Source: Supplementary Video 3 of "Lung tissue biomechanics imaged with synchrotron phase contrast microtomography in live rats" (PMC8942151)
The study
The authors use synchrotron phase-contrast CT over time in three healthy, anaesthetised, mechanically ventilated female rats to measure how peripheral airspaces and blood vessels deform with breathing and heartbeat.

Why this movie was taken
The text assigns video 3 to dynamic strain maps of blood vessels, but the first and last frames are plain greyscale CT without a colour map, so it may instead be the structural animation (video 1). One circular axial slice; no stain, contrast comes from X-rays. In its figure of such slices the paper labels bronchus, artery, heart, interlobar scissure, rib and alveoli. Any colour overlay would be local strain (volume change relative to the start of the breath). Voxels 6 µm, field about 15.4 mm; 78 reconstructed time points, 10 ms apart, cover one breath of about 760 ms (two heartbeats), pooled from about 700 breaths. Playback speed and number of cycles shown are not stated; no printed clock or scale bar.

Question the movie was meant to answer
How do lung structures, including blood vessels, move and deform during a ventilated breath, and where?

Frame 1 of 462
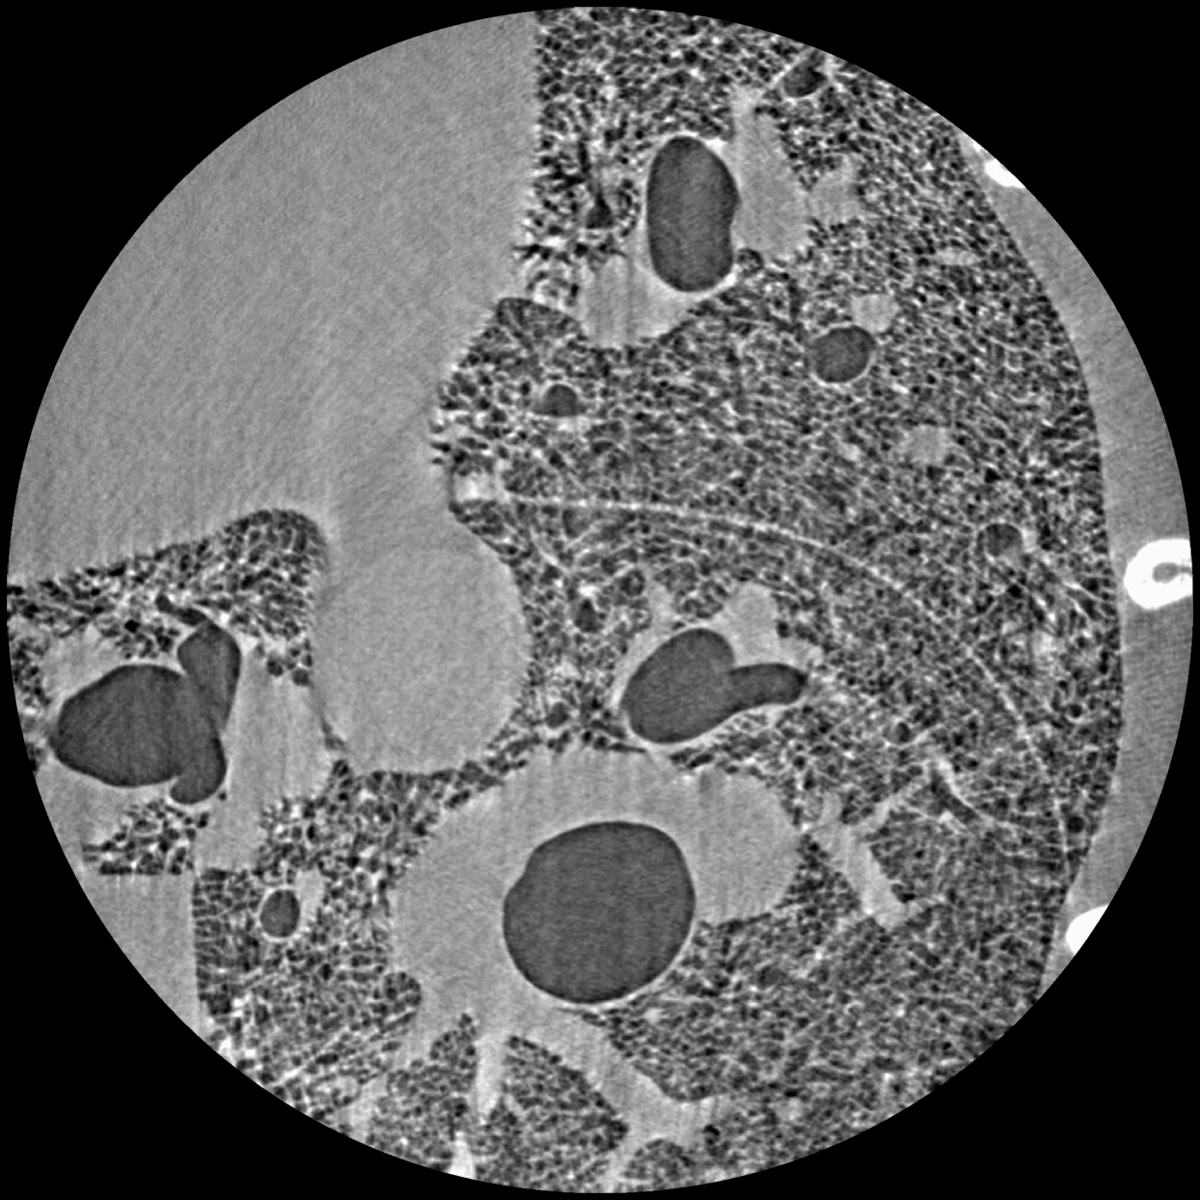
This is a living rat's chest in cross-section, where air-filled lung surrounds the beating heart inside the rib cage. The bronchi, smooth dark ovals with thin bright walls, carry gas through branches into the alveoli, the fine dark mesh filling each lobe. Blood and soft tissue look equally grey without a stain, so the heart is the large uniform mass, and the solid profiles hugging the bronchi are mostly pulmonary arteries and veins. The rounded body beside the heart is probably a cardiac chamber or great vessel. A curved bright line marks the fissure, where two lobes meet and can slide, and rib sections sit in the chest wall.

The ventilator pushes gas in under positive pressure, and elastic recoil drives it out. Alveolar septa tether airways and vessels, so inflation should pull on both while each heartbeat distends arteries and nudges nearby lung. The experiment asks how these two rhythms deform each structure.

Here the lung is aerated and its bronchi are open, with no obvious collapse. If the movie begins at the start of a breath, this is near end-expiration, but one frame cannot prove it. Spiky alveoli along the heart border probably reflect residual cardiac motion, rather than true alveolar shape.

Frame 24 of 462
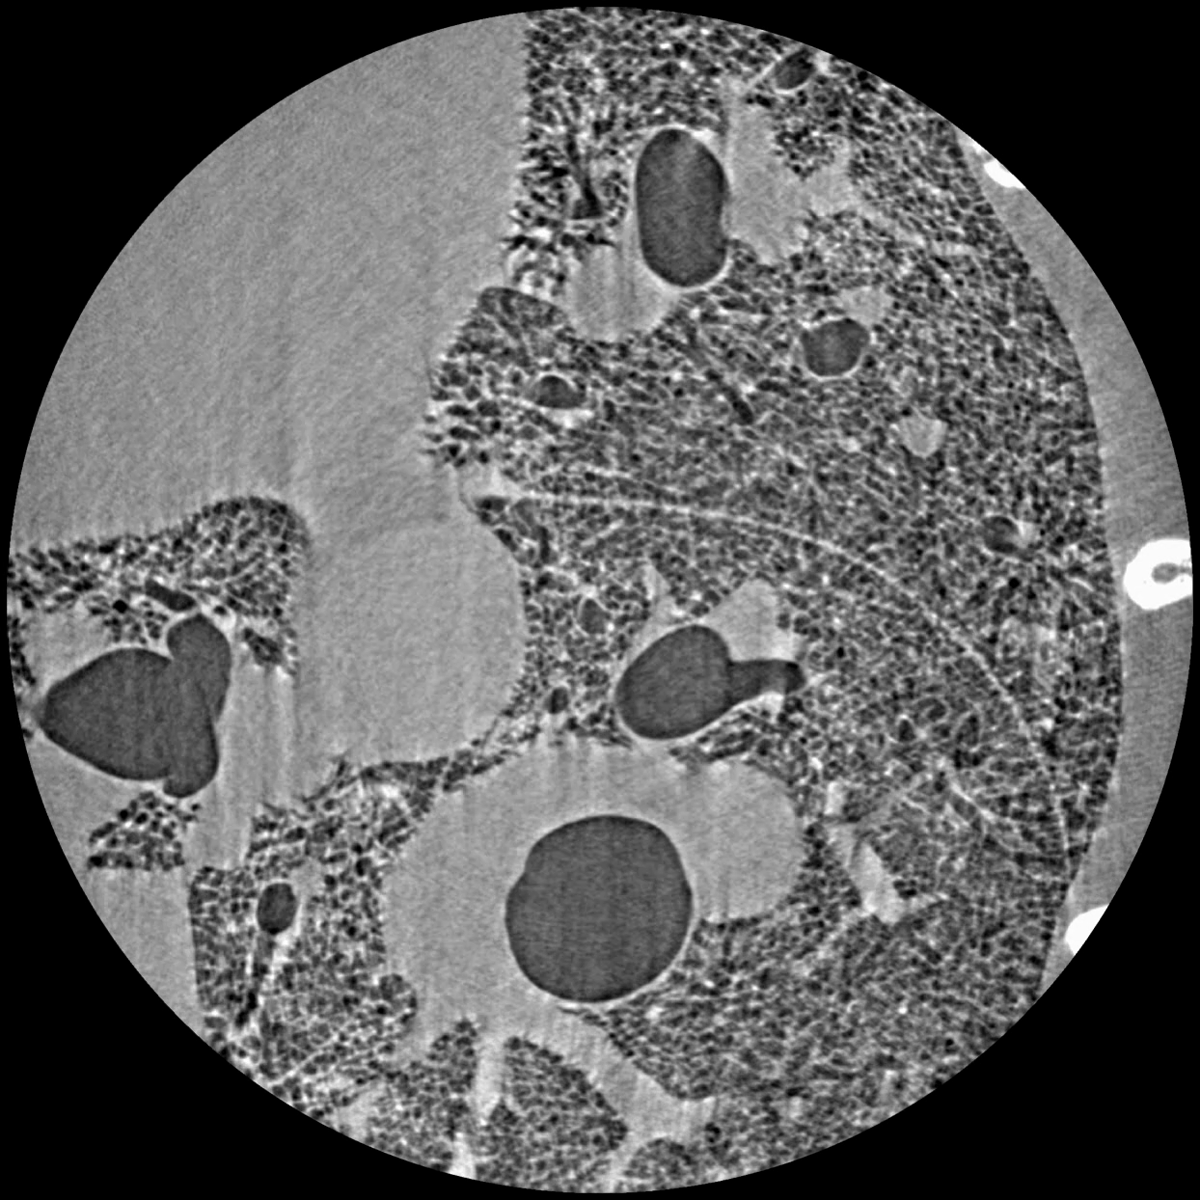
The heart begins giving space to the lung on both of its faces, probably because a ventricle has started to contract. By frame 24 the border of the lobe lying along the heart (the upper lobe here; the lower lobe, across the fissure, surrounds the largest bronchus) has advanced about 0.2 mm. Lung on the heart's other face has advanced 0.3–0.4 mm, fastest in the last step. The rounded body widens by about 0.2 mm meanwhile, so it does not shrink with the main mass.

The lung also starts sliding along the body axis. A small airway in the medial lung, beyond the largest bronchus, is first cut as an oval and gains a lengthwise branch by frame 13; by frame 24 another slender airway lies open in the upper lobe. These airways did not newly open; different levels of the tree probably entered the plane.

The ribs and chest-wall border keep their position, so this early motion is driven mainly from the heart side. The largest bronchus keeps nearly the same calibre, so transport clearly exceeds airway widening. The slice alone does not yet show whether the ventilator is inflating the lung.

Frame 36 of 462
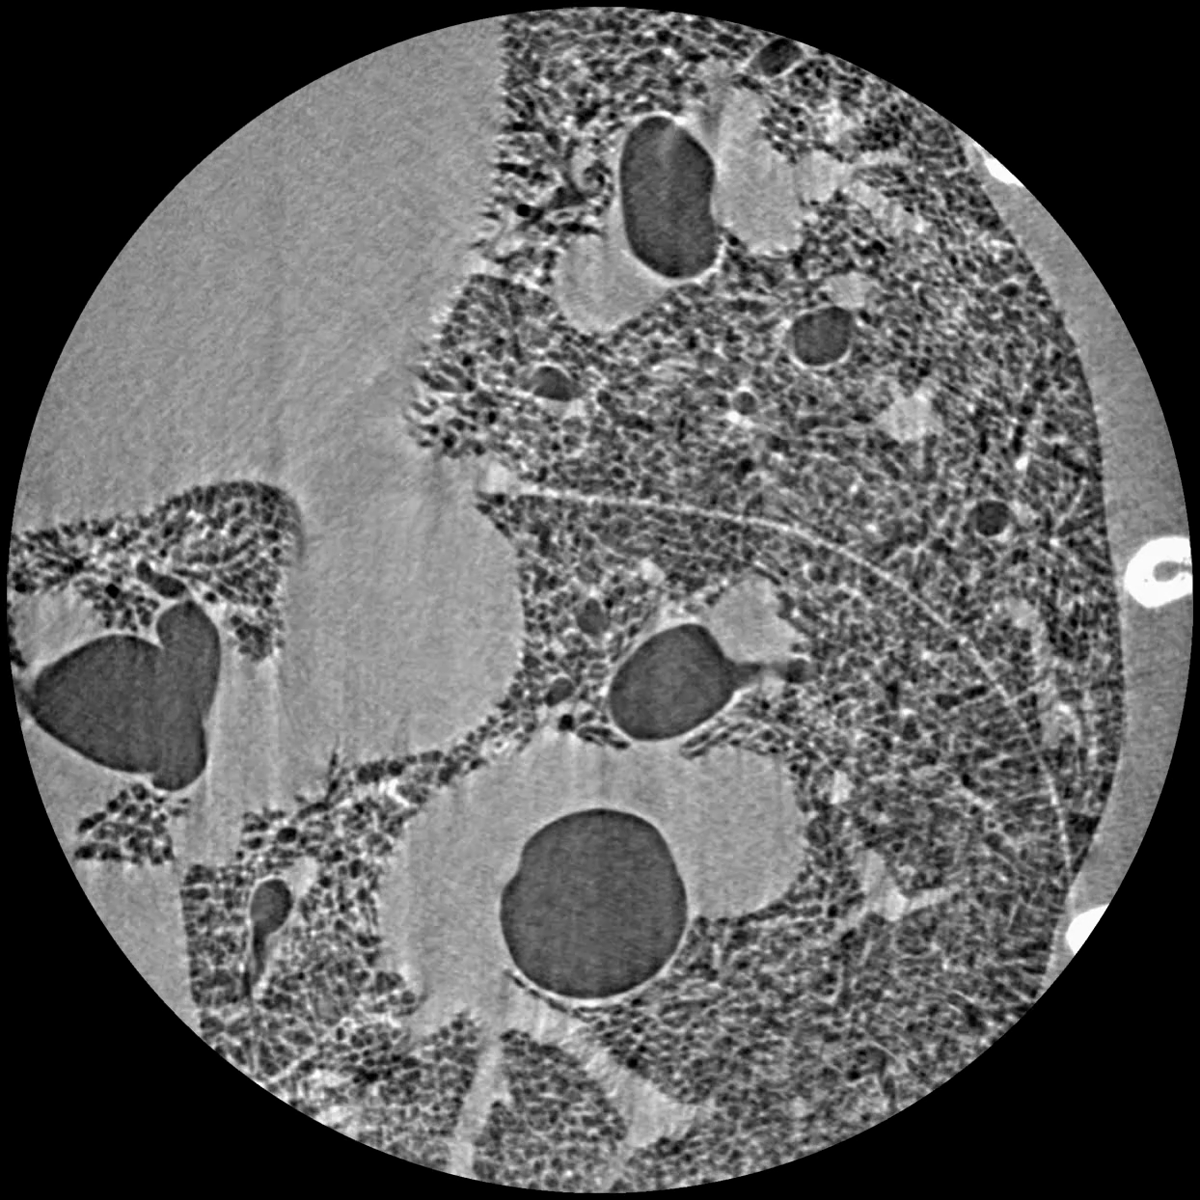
The lung keeps sweeping along the body axis, and the airway tree passing through the slice supports the earlier reading. The slender airway above the fissure, cut lengthwise before, becomes a small round profile beside a bright vessel. Near the ribs, a small airway briefly shows a side branch toward the pleura, then is round again. The lower-lobe bronchus's branch narrows to a pinched neck. The plane is probably leaving these branch points; constriction is unlikely, since the largest bronchus keeps nearly the same calibre.

The lung now also gains ground against the heart. Its border beside the heart shifts about 0.3 mm inward, away from the ribs, while the chest-wall border and ribs hardly move. Gas entering compliant alveoli could push it, but a contracting heart, or a different heart level in the slice, would look similar.

The anatomy changes in two steps, each held about six frames. If the movie's 462 frames carry the 78 time points once, this is roughly 20 ms of one breath.

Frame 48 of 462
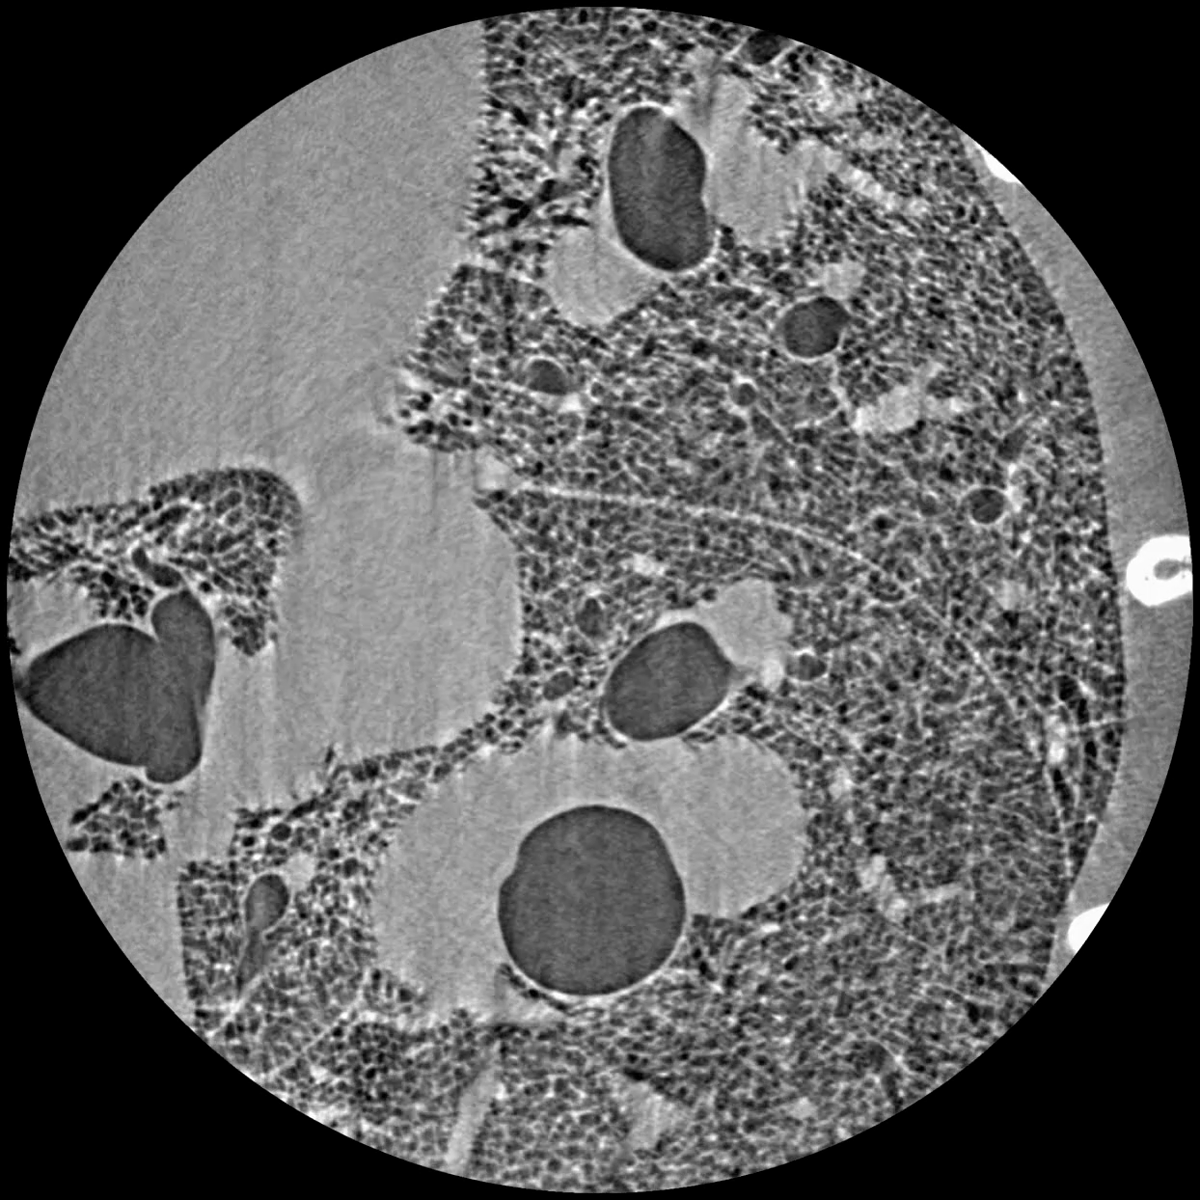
The lung keeps sliding through the slice, and the lower-lobe bronchus now settles what its pinched neck meant. The neck closes to a stub, then vanishes, leaving the daughter airway as a separate, open round lumen with vessel-density tissue between the two. The plane has passed the branch point; a constricting airway would probably not leave an open daughter beside an unchanged parent. A vessel beneath the largest bronchus similarly loses its connection to its outer segment.

The in-plane motion differs between lobes. Upper-lobe airways shift roughly 0.15–0.2 mm obliquely toward the heart and away from the fissure, whereas the lower-lobe bronchus, the largest bronchus and the ribs barely move. The heart-facing lung border advances about another 0.2 mm. This gradient fits expansion of the upper lobe, perhaps with slip at the fissure, and favours inflation, although a shrinking heart chamber or oblique through-plane motion could contribute. The largest bronchus still shows no clear widening, so its wall has not visibly followed the parenchyma.

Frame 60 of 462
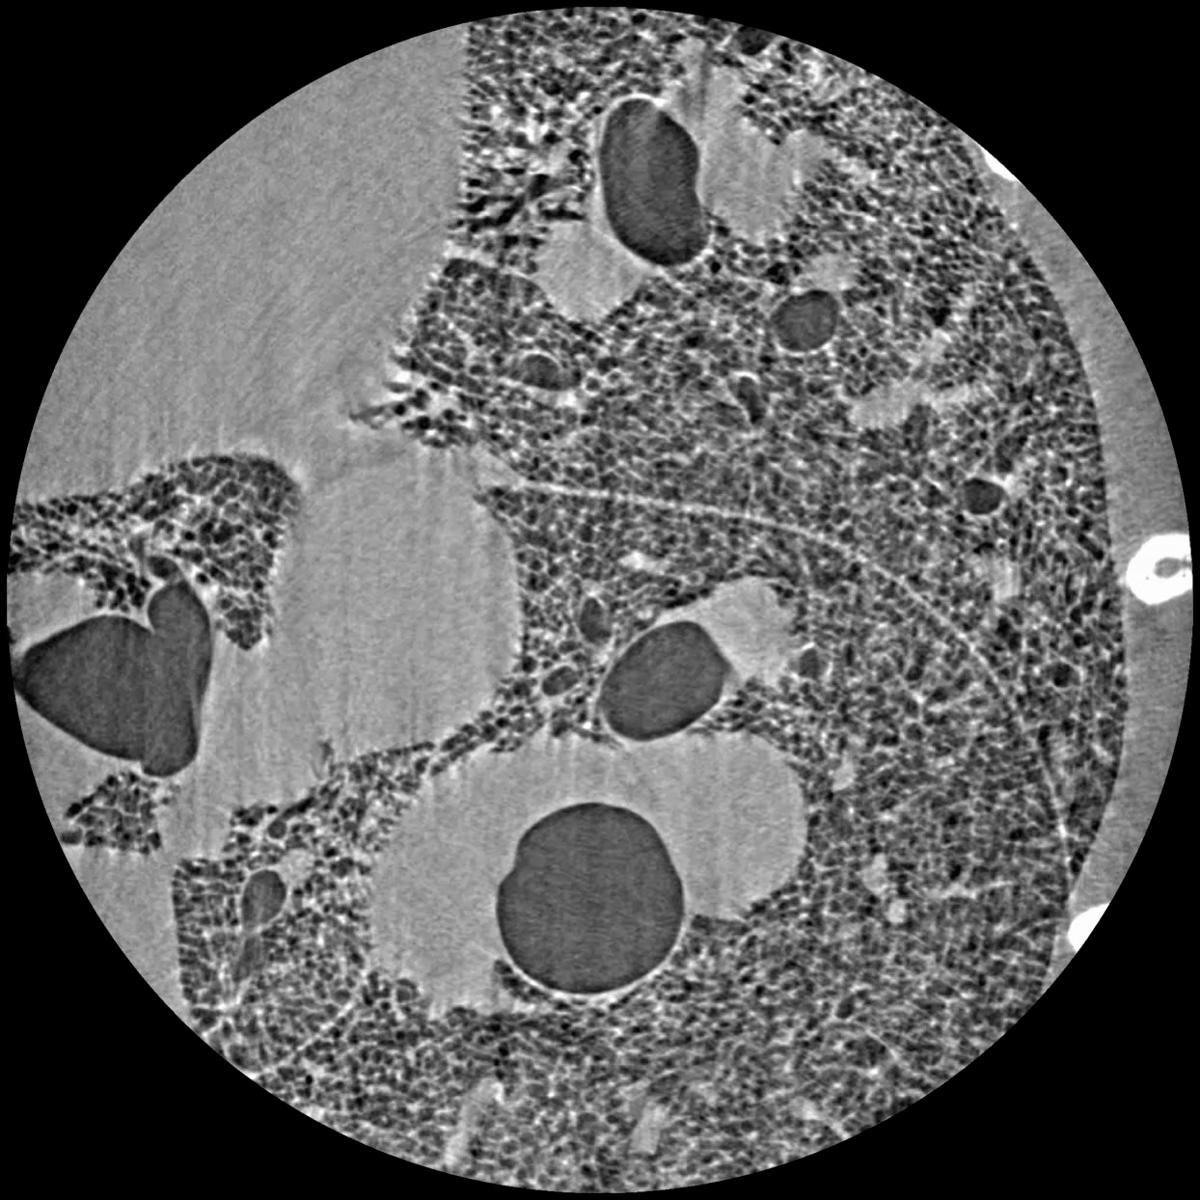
The lung keeps expanding or being carried along the body axis, and its thin edge beside the heart moves furthest. This pointed tip of the upper lobe pushes roughly 0.5 mm further between heart and rounded body, and the border above it advances about 0.2 mm. Upper-lobe bronchi follow by only about 0.1 mm, with no clear calibre change. Inflation would produce this gradient, because tissue displacement adds up toward a free edge. A retreating heart or an obliquely sliced tip could exaggerate it.

Sliding also brings new levels of the vascular tree into view: an upper-lobe vessel gains an upward side branch, while a lower-lobe vessel splits into two profiles. These are probably branch points crossing the plane, so neither shows vascular strain.

The airway cluster beside the heart also drifts about 0.1 mm in the upper lobe's direction, so part of that lobe's motion may be shared mediastinal movement, weakening my earlier case for local expansion. The largest bronchus and ribs stay nearly still.

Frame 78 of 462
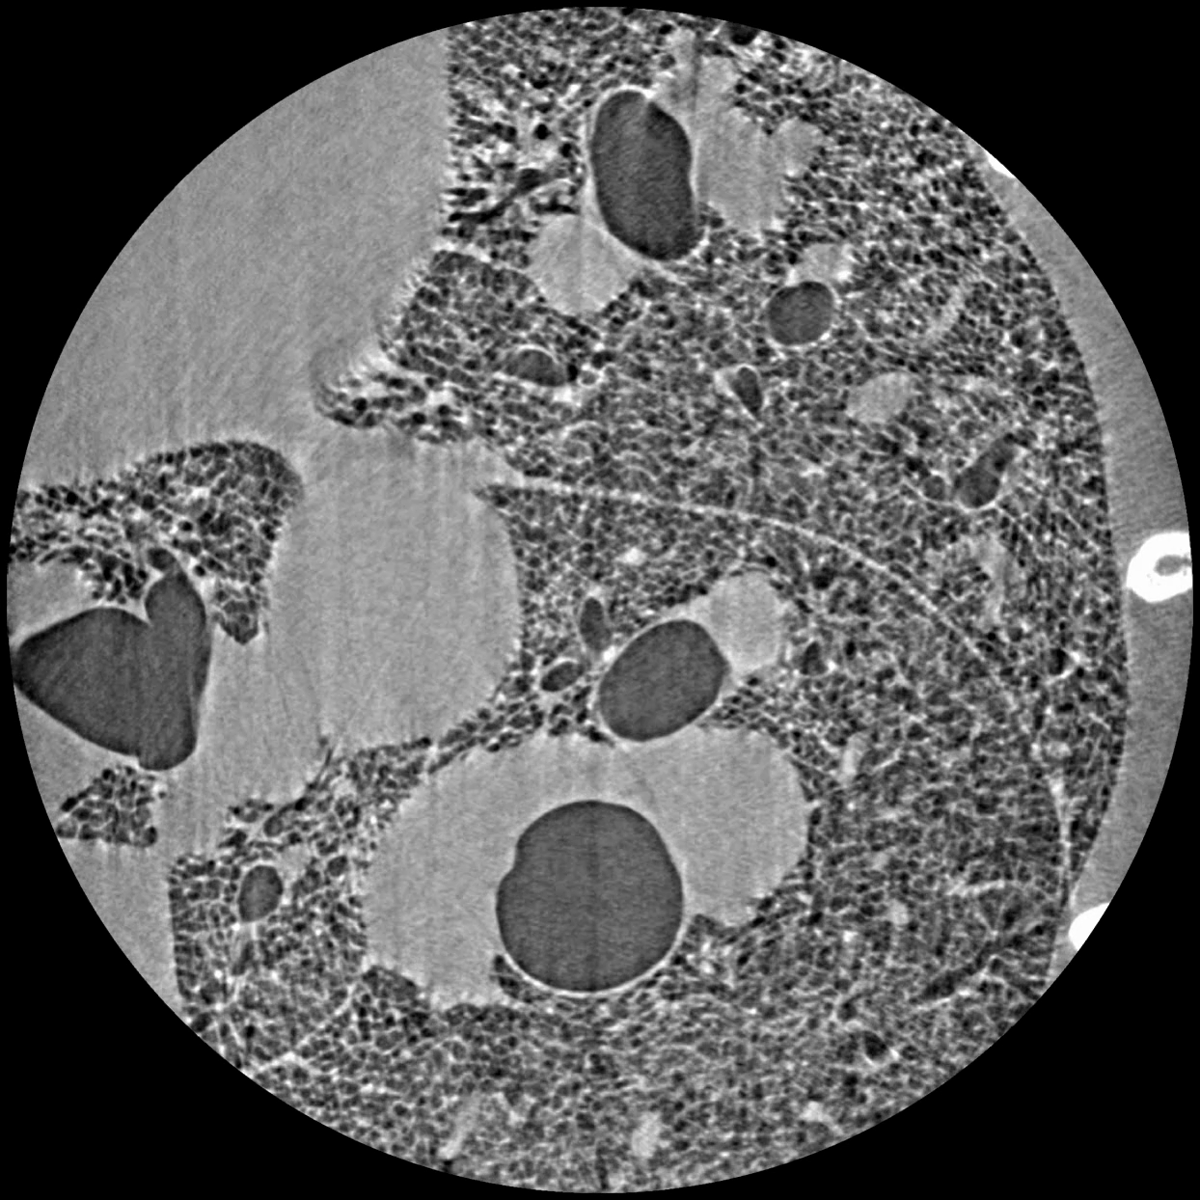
The lung continues in the same direction, and its free edge beside the heart still outruns the tissue behind it. The upper-lobe tip gains roughly another 0.5–0.6 mm and rounds off, while the border above it moves about 0.2 mm and upper-lobe bronchi 0.1–0.15 mm. The smooth, blurred tip may be lung just entering the slice, so its advance probably overstates local stretch.

The chest wall now shows a second, slower motion. The rib section facing the fissure has crept about 0.08 mm since frame 24, the lung's chest-wall border has moved about 0.05 mm outward, and the rib section beside the upper lobe has shrunk to about a third as it leaves the plane. That fits continuing inflation beneath a cardiac movement.

Sliding along the body axis also carries further branch points through the plane. The airway near the ribs gains an open limb toward the pleura, while a neighbouring upper-lobe vessel loses its side branch. In the medial lung, beyond the largest bronchus, the lengthwise branch parts from its small airway. These opposite changes fit a moving tree better than coordinated airway opening or vessel narrowing.

If the movie covers one breath, about 130 ms have passed, a third of a heartbeat, so both rhythms can contribute.

